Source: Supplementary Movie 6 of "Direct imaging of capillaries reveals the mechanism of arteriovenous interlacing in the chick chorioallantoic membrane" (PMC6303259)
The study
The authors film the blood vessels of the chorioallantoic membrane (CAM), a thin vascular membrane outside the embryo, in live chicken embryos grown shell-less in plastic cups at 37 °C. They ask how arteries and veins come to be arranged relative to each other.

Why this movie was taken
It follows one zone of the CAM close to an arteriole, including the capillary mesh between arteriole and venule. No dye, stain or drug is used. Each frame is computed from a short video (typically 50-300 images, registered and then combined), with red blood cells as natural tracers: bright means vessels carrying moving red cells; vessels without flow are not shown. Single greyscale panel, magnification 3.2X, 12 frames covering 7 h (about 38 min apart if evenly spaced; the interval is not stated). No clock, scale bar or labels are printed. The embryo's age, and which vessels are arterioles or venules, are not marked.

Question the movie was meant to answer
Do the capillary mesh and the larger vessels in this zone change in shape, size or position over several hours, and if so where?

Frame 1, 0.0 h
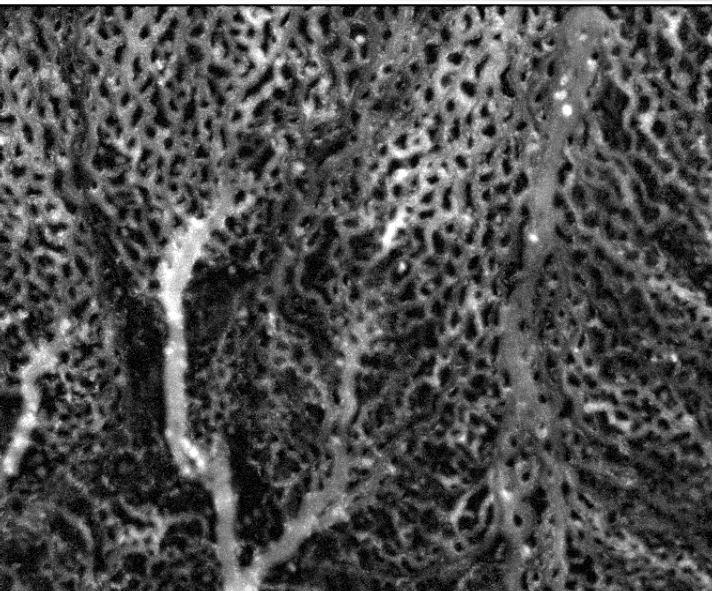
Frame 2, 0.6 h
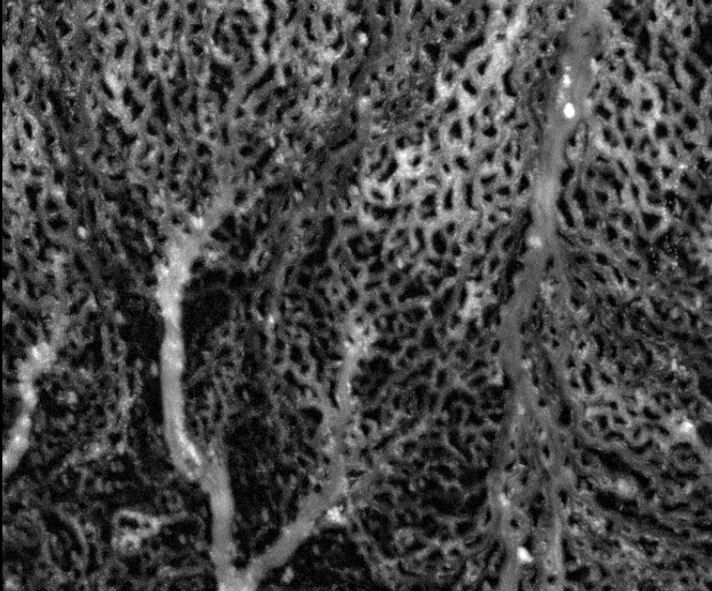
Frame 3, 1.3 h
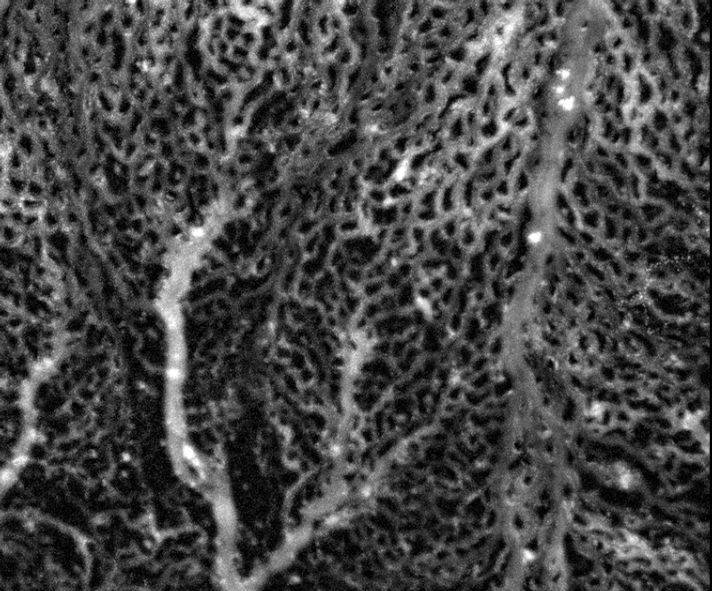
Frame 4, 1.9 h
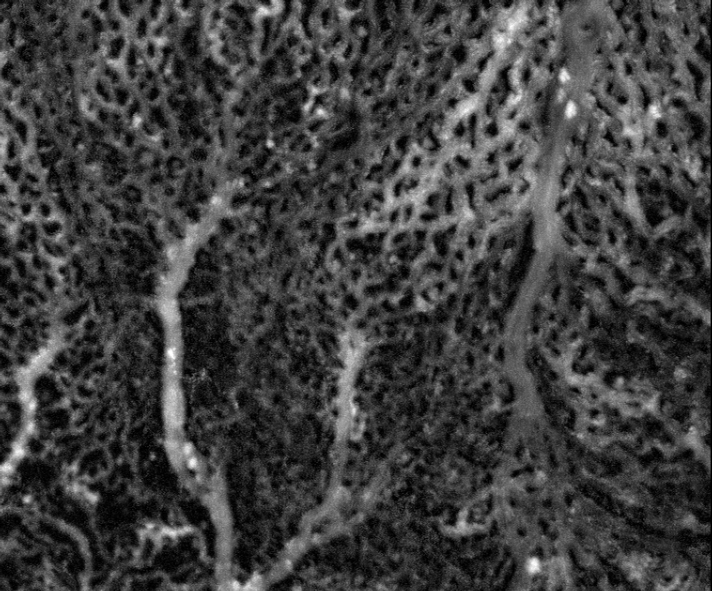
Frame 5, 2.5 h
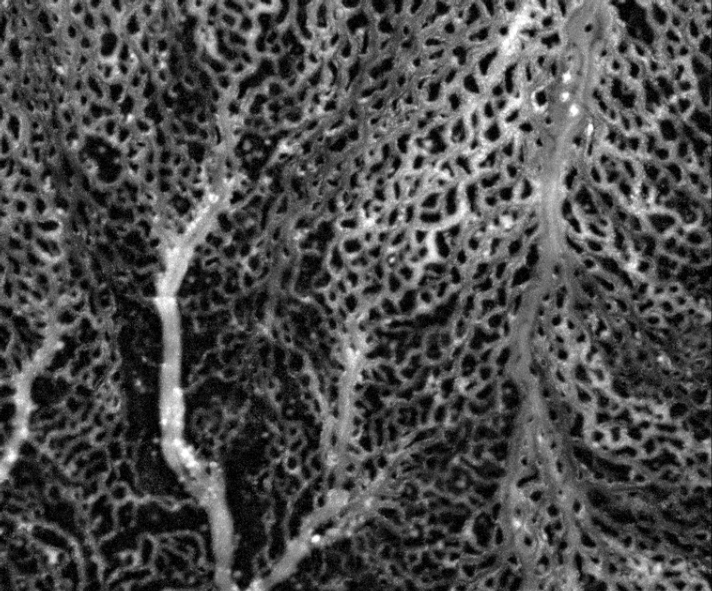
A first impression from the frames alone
A dim longitudinal strand between two arterioles may be an interleaved venule in the making. Frames: a smooth, dim, elongated strand with slanting capillaries joining it runs between the two bright arterioles, clearest at 3.8 and 5.1 h and recurring at 5.7 and 7.0 h. Its dimness and oblique tributaries resemble the venule more than the arterioles. Inference: the mesh between neighbouring arterioles may drain into a small vein there, which would be arteriovenous interlacing at an early stage. Flow direction and depth are unknown.

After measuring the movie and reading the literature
Dim capillary lane between two arterioles, probably venous
Between two small arteries in one chick embryo membrane, a dim lane of aligned capillaries persists for seven hours; its form suggests drainage towards a vein, but its flow was not recorded and it does not turn into a vein during the film.

Two tests that the venous claim needs cannot be run: the direction of red cells in the strand, and its junction with a vein. A third, whether it is becoming a vein, was run and came out negative.

What is seen is real. In this one specimen a lane of capillaries runs lengthwise between the left arteriole and the middle twig, with smaller capillaries joining at a slant. After tissue tracking it is aligned in 12 of 12 frames, more than 99% of randomly placed copies of the path, and smoother than 99.5%. Among 336 control paths chosen on the second half of the film and scored on the first, none matches it on both measures. It is a perforated bundle rather than a tube, and its brightness is average for the mesh; the labelled venule is nearly twice as bright, so dimness is poor evidence that it is venous.

The case for drainage rests on analogy. Dim lanes or frayed vein roots lie between arterioles in four of four other movies, by eye. In Movie 7, the only one with flow, such a lane carries cells towards the vein, in agreement with the authors' map. But tissue beside the lane and the nearby arteriole flow the same way, so this does not prove the lane is special. A boundary between two arteriolar territories with little through-flow remains the main rival.

'In the making' is not supported. Alignment is flat and texture becomes, if anything, slightly rougher over seven hours. The same measure in Movie 9, where a vein visibly forms, falls by about half (0.25 to 0.13) as alignment doubles. The strip is not squeezed either: its sides separate by 8%, against 12% across the swelling patch and 6.5% across the venule. Why the capillaries are aligned was not tested.

The source paper already holds the idea. The movie caption mentions venules squeezed between swollen domains; Fig. 3a shows this field without labelling the strand; Figs 2a, 4b and 5 show veins or presumptive venous paths between arterioles. A later study of the same membrane describes mesh, preferential pathway, then fused venule, as coalescent angiogenesis (PMC8669669). The strand resembles its second phase.

What is left is one unlabelled example of a known structure that stayed unmerged for seven hours: ordinary, and scored low.

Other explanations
(1) Boundary between two perfusion territories, aligned by strain or parallel flow, with little through-flow (about 20%). For: ordinary brightness, remaining holes, no maturation, flow unknown. Against: form resembles the flow-carrying lane in Movie 7. Points either side separate by 8%, v 12% in the bright patch, 6.5% across V and 4.5% in mesh right of V: no narrowing, so no sign of active squeeze; tracking is smoothed over about 70 px and could miss a narrow change. (2) Small arteriolar end-branch (about 5%). Against: arterioles are brighter (2.2-2.4 and 1.8-2.2 v 0.93-0.95) and no trunk joins the lane from below. (3) Defocus, registration blur or display artefact (about 5%). Against: moves with the tissue, in 12 of 12 frames despite exposure changes (frame means 51-120), with sharp mesh beside it. A slightly deeper path is not excluded. The reader's argument that the strand is as dim as the venule is wrong in number: V is 1.75, nearly twice the strand.

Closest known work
Nearest opened: PMC8669669, coalescent angiogenesis (passages opened): CAM filmed up to 33 h; isotropic mesh, preferential pathway, emergent vessel, established venule by coalescence of parallel capillaries, with small islands aligned in the pathway. Same: tissue and form (phase II). Different: perfusion was measured there, and the lane here does not progress in 7 h. PMC6303259 (source, opened): presumptive venous paths between arterioles; does not single out this strand. PMC2911408 (abstract only): pillars aligned with the dominant vessel. Left as new: only that this one lane stayed unmerged for 7 h.

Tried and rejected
Unregistered time mean blurred the strand. First tracking script failed on a library argument. Progressive maturation: not found, with a positive control in Movie 9; that control takes the best path in each frame and can switch between roots, so it tracks the region rather than one vessel. Narrowing of the strip: not found. Movie 8 as the same field later: no convincing match by eye. First Movie 7 flow analysis dominated by stationary pattern, replaced. Flow confined to the lane in Movie 7: not found.

